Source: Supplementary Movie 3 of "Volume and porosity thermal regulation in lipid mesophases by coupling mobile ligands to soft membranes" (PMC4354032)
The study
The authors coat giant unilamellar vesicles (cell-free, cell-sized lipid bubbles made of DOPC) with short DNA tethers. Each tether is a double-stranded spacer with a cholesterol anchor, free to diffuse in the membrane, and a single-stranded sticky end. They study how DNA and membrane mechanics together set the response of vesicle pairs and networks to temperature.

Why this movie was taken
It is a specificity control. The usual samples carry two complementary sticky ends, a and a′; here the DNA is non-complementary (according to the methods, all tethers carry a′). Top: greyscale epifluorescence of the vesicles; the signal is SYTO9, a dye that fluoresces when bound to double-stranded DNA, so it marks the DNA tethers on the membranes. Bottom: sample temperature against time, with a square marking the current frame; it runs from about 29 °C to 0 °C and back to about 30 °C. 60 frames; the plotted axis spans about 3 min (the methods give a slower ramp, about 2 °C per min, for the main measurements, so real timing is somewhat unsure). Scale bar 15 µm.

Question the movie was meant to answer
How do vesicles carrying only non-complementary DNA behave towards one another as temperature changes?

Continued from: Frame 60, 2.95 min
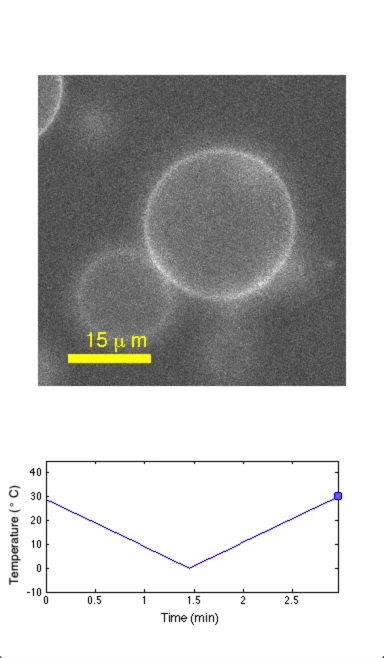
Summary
These cell-free DOPC vesicles carry mobile, cholesterol-anchored DNA tethers, outlined by SYTO9 on the double-stranded spacers. Complementary sticky ends could bridge two membranes and pull them into a flat patch, against membrane tension and the entropic cost of confining tethers. Here every tether carries a′, so bridges should not form.

During cooling from about 29 to 0 °C (0–1.45 min), two vesicles stayed close with no flat patch, opening briefly by about half a micrometre (0.65 and 1.00 min), and the larger slid around its neighbour, notably by 0.90 min. The large vesicle's outline undulated from 0.15 to 0.55 min, then stayed smooth and round through the cold until about 1.85 min. At about 4 °C, before and after the minimum (1.25 and 1.65 min), the pair's spacing matched within about 0.1 µm. During rewarming the undulations returned from about 1.90 min; the pair loosened at 2.25 min, separated by over 1 µm at 2.45 min (about 20 °C), and came back together by 2.70 min. It finished near 30 °C with slightly overlapping outlines but no clear facet. The third vesicle wandered away overall. Slow diffusion and uneven flow probably explain most motion; the junction's brightness rose and fell with membrane overlap.

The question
Vesicles carrying only a′ tethers show no temperature-driven adhesion: they touch or nearly touch, slide, separate and return without forming a clear flat patch. The movie answers this clearly for strong or lasting adhesion, but only partly for very weak attraction, because it follows one pair.

The study's complementary pair (Supplementary Movie 1) shows what is missing. Its patch is about 12 µm long near 30 °C, shrinks to about 5 µm near 0 °C and regrows on warming, and it is always four or more times brighter than the rims. Bridged contacts therefore shrink rather than spread on cooling, and the warm ends are the strongest test of patch size. Here the junction never clearly exceeds twice the rim brightness, about what two superimposed membranes give, at either warm end or in the cold. Sliding at 0.90 and 1.85 min, separation at 2.45 min, and re-approach without spreading from 2.70 to 2.95 min add to this. The smaller vesicle's blur limits the final frames. The time axis may also be compressed: the complementary movies show similar ramps lasting about 50 min, so speeds should not be taken from it.

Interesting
First, the large vesicle switches between undulating and smooth: slack from 26 to 18 °C on cooling, taut from about 17 °C through the minimum, slack again from about 9 °C on warming. Thermal contraction and expansion of its bilayer probably explain the tightening and the return of slack; I am moderately confident. The lower temperature on rewarming would fit some water lost while taut, and it narrowed by about 1% between 15 and 0 °C, but this is a guess. Why slack first appeared during cooling is unclear. Its two neighbours stayed smooth while in focus, so slack varies between vesicles. Fluctuation analysis of many vesicles, with osmotic control, would test this.

Second, the smaller vesicle's rim fades and blurs late (from 2.20 min) while its neighbour's stays comparatively sharp. It has probably changed height, through flow or altered buoyancy; I am moderately confident. Selective tether loss is less likely. Confocal z-stacks with a separate lipid dye would distinguish these.

Third, rims stand out from the background better in the cold (1.65 min) than at either warm end, and the background also darkens in the cold in the complementary movie. SYTO9 may bind more strongly when cold, since bleaching alone would not raise contrast and then lose it again; confidence is low, because focus and display scaling could contribute. Raw intensities from fixed-exposure ramps, compared with a covalent DNA label, would test it.

